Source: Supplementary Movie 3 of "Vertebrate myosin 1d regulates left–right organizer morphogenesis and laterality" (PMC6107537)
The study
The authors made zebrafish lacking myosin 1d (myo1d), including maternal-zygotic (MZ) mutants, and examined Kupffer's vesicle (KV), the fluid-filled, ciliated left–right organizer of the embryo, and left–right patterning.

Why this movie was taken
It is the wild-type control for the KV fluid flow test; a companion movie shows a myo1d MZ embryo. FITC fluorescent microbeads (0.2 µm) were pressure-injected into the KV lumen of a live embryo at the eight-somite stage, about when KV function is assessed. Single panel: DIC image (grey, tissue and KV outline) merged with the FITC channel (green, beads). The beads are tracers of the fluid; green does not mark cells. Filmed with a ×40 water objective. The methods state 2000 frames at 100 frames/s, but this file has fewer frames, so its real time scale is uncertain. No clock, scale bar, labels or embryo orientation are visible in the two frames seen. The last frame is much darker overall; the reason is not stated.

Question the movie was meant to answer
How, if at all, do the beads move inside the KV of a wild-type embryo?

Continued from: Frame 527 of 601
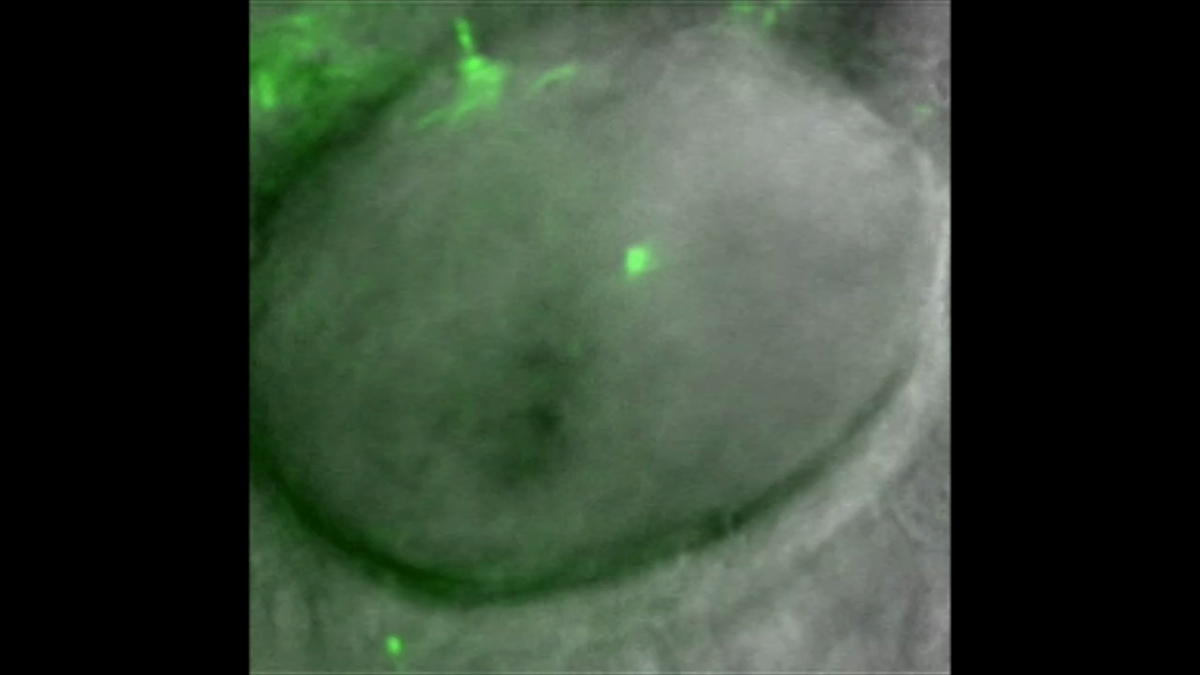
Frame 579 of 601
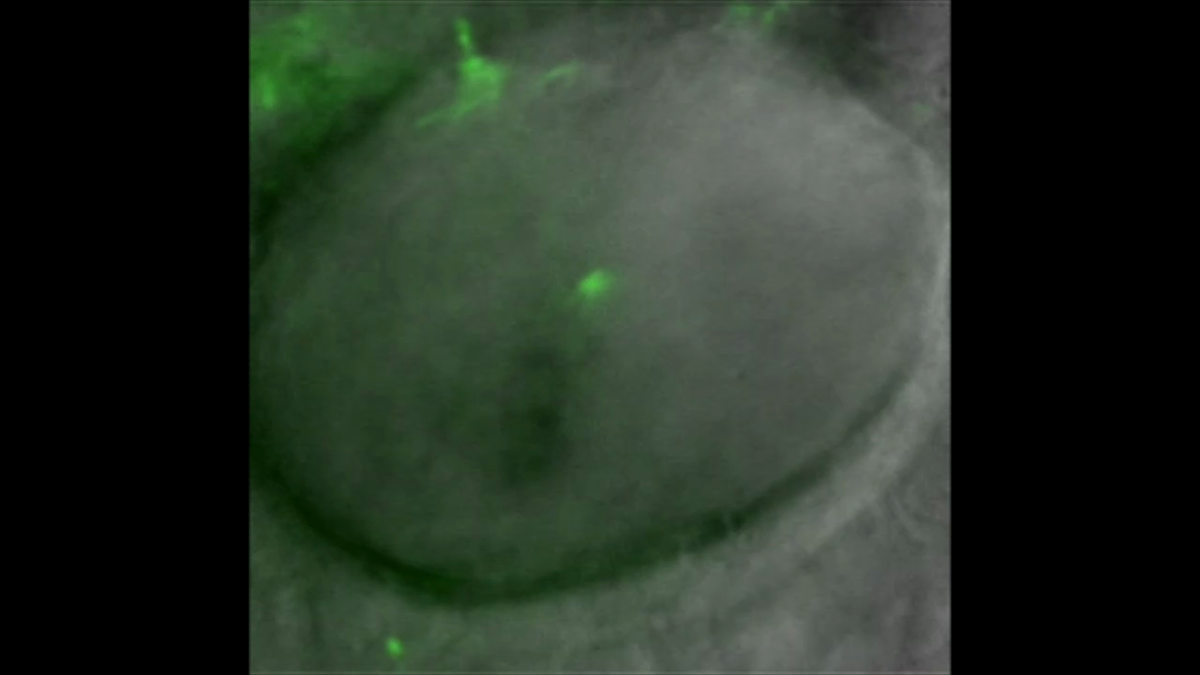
Fluid in the inner part of Kupffer's vesicle keeps carrying the bead cluster toward the middle, without a clear sustained reversal. The cluster advances about 7% of the vesicle's width, moving faster in the second half. For an 80 µm vesicle that averages about 11 µm/s at 100 frames per second, or 3 µm/s if the file spans 20 s, again slower than most wall-side beads.

The path is mostly inward and, judged from the vesicle's middle, slightly against the clockwise sense, so my earlier "some clockwise progress" does not hold here. An off-centre axis of rotation, a local eddy or a three-dimensional return flow could explain it. On the far side, by contrast, a faint bead comes into view at about frame 567 and moves clockwise by about 5% in ten frames, roughly 40 or 13 µm/s.

The cluster's outline changes from compact to two-lobed, elongated, jagged and compact again, still fitting tumbling. The final dimming affects aggregates, tissue and lumen alike and is probably a fade-out added to the video, so it reports nothing about the beads. No circuit is completed.

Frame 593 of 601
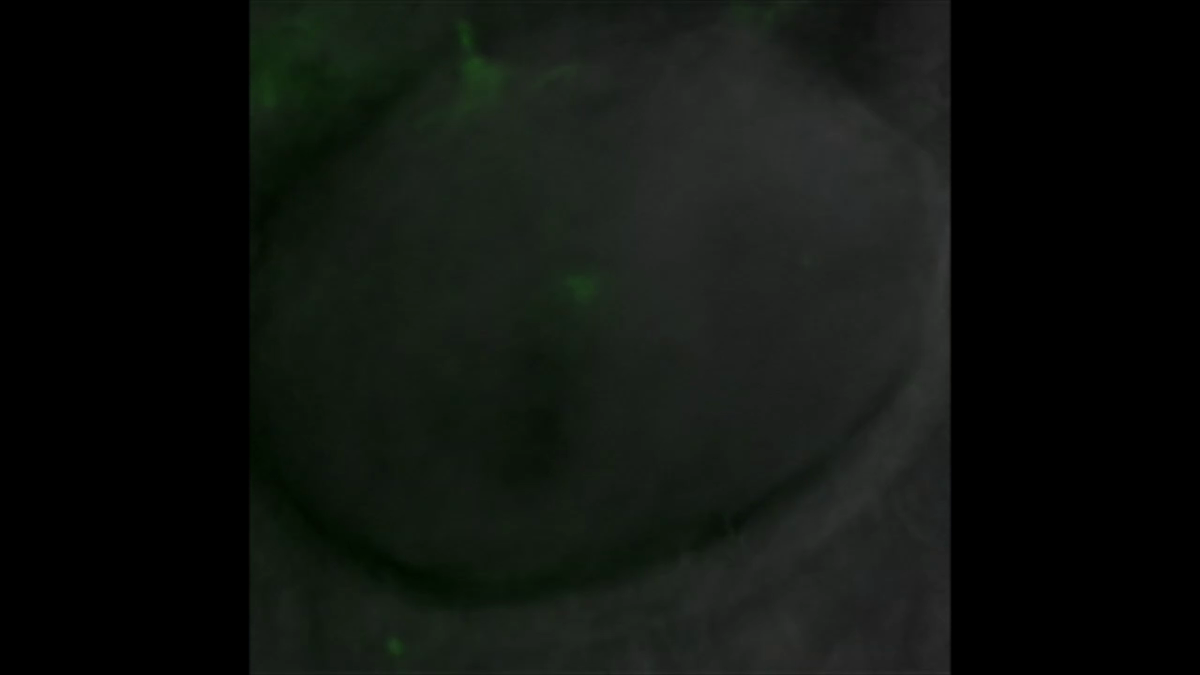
Cilia-driven flow in Kupffer's vesicle still appears stronger toward the far wall than around the bead cluster. A faint speck, probably the far-side bead seen just before, is visible again at about frame 584. If it is one bead, it moves clockwise as filmed without reversing, covering about 6% of the vesicle's width in nine frames, mostly in the first part. For an 80 µm vesicle that averages roughly 50 µm/s at 100 frames per second, or 16 µm/s if the file spans 20 s, beyond likely diffusion.

The bead cluster drifts only about 2% over the whole interval, at roughly 10 or 3 µm/s. It now moves mostly sideways, against the clockwise sense about the vesicle's middle, which still fits an off-centre rotation axis or a local eddy. Its outline spreads, probably through turning or defocus.

Stuck aggregates hold position and dim together with lumen and tissue as the video fades out, so the darkening says nothing about the cilia. No circuit is completed.

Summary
Kupffer's vesicle is a closed epithelial sac whose motile cilia, in other zebrafish work, circulate the lumen fluid and help to break left–right symmetry. Here the vesicle stays inflated throughout, and the beads only report fluid movement because the cilia are not resolved. Directed flow is already present in the first bead that can be followed, which travels outward and clockwise as filmed at frames 33–59. Until about 141, other tracers jitter and make only short runs. From about 147–249, beads travel far along the wall, clockwise. By 263–289, tracers in separate regions move clockwise together, favouring a shared circulation over one local eddy. Beads below the middle (301–309) and beside the cluster (495–523) also go clockwise. Between 421 and 593 a bead cluster tumbles and drifts about 15% of the vesicle's width, mainly inward and finally slightly against that sense. Unlabelled particles near the far wall stream inward at 289–301 and 363–387. Aggregates at the margin and outside stay nearly fixed. The late darkening is probably a video fade-out. Real time is uncertain: 601 frames would be 6 s at 100 frames per second.

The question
Beads in this wild-type vesicle do move directionally, mainly clockwise as filmed, as expected if cilia drive circulation. The movie answers the question partly. The best evidence is the sustained wall-side travel in frames 147–249 and the simultaneous tracers in 249–289. Speeds of very roughly 40–100 µm/s at 100 frames per second, or 12–30 µm/s if the file spans 20 s, assume an 80 µm vesicle. Other work reports about 10 µm/s in wild type at 7–8 somites [PMC5608511], which makes the 20 s reading more plausible. Tracers are few and leave focus, so none completes a circuit. Unknown orientation prevents a match to the anticlockwise dorsal view [PMC4980428], and this control alone cannot show what Myo1d does.

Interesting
1. Speed varies within the vesicle. The cluster and some inner particles are slow, but a bead below the middle is about as fast as wall-side beads, so a simple decline away from the wall is not established. Confidence is low to moderate; many single beads tracked in three dimensions, with cilia labelled, would test it.

2. The inward stream near the far wall and the cluster's late path (527–593) both run partly against the clockwise sense. The rotation axis may be off-centre or tilted, or a return flow or local eddy may exist; the stream could also lie at another depth or outside the lumen. The paths are fairly clear but their cause is uncertain. Volumetric flow mapping, repeated after stopping cilia, for example in *dnah9*-deficient embryos, would separate these.

3. The isolated bead outside the vesicle shifts by about 2% of its width between frames 27 and 593. The wall drifts by about 1% in much the same direction, so part of this is probably slow movement of the whole embryo; the rest, including a quick step near frames 319–335, may be local tissue movement. Confidence is low. Membrane-labelled time-lapse with fixed reference marks, without bead injection, would test it.

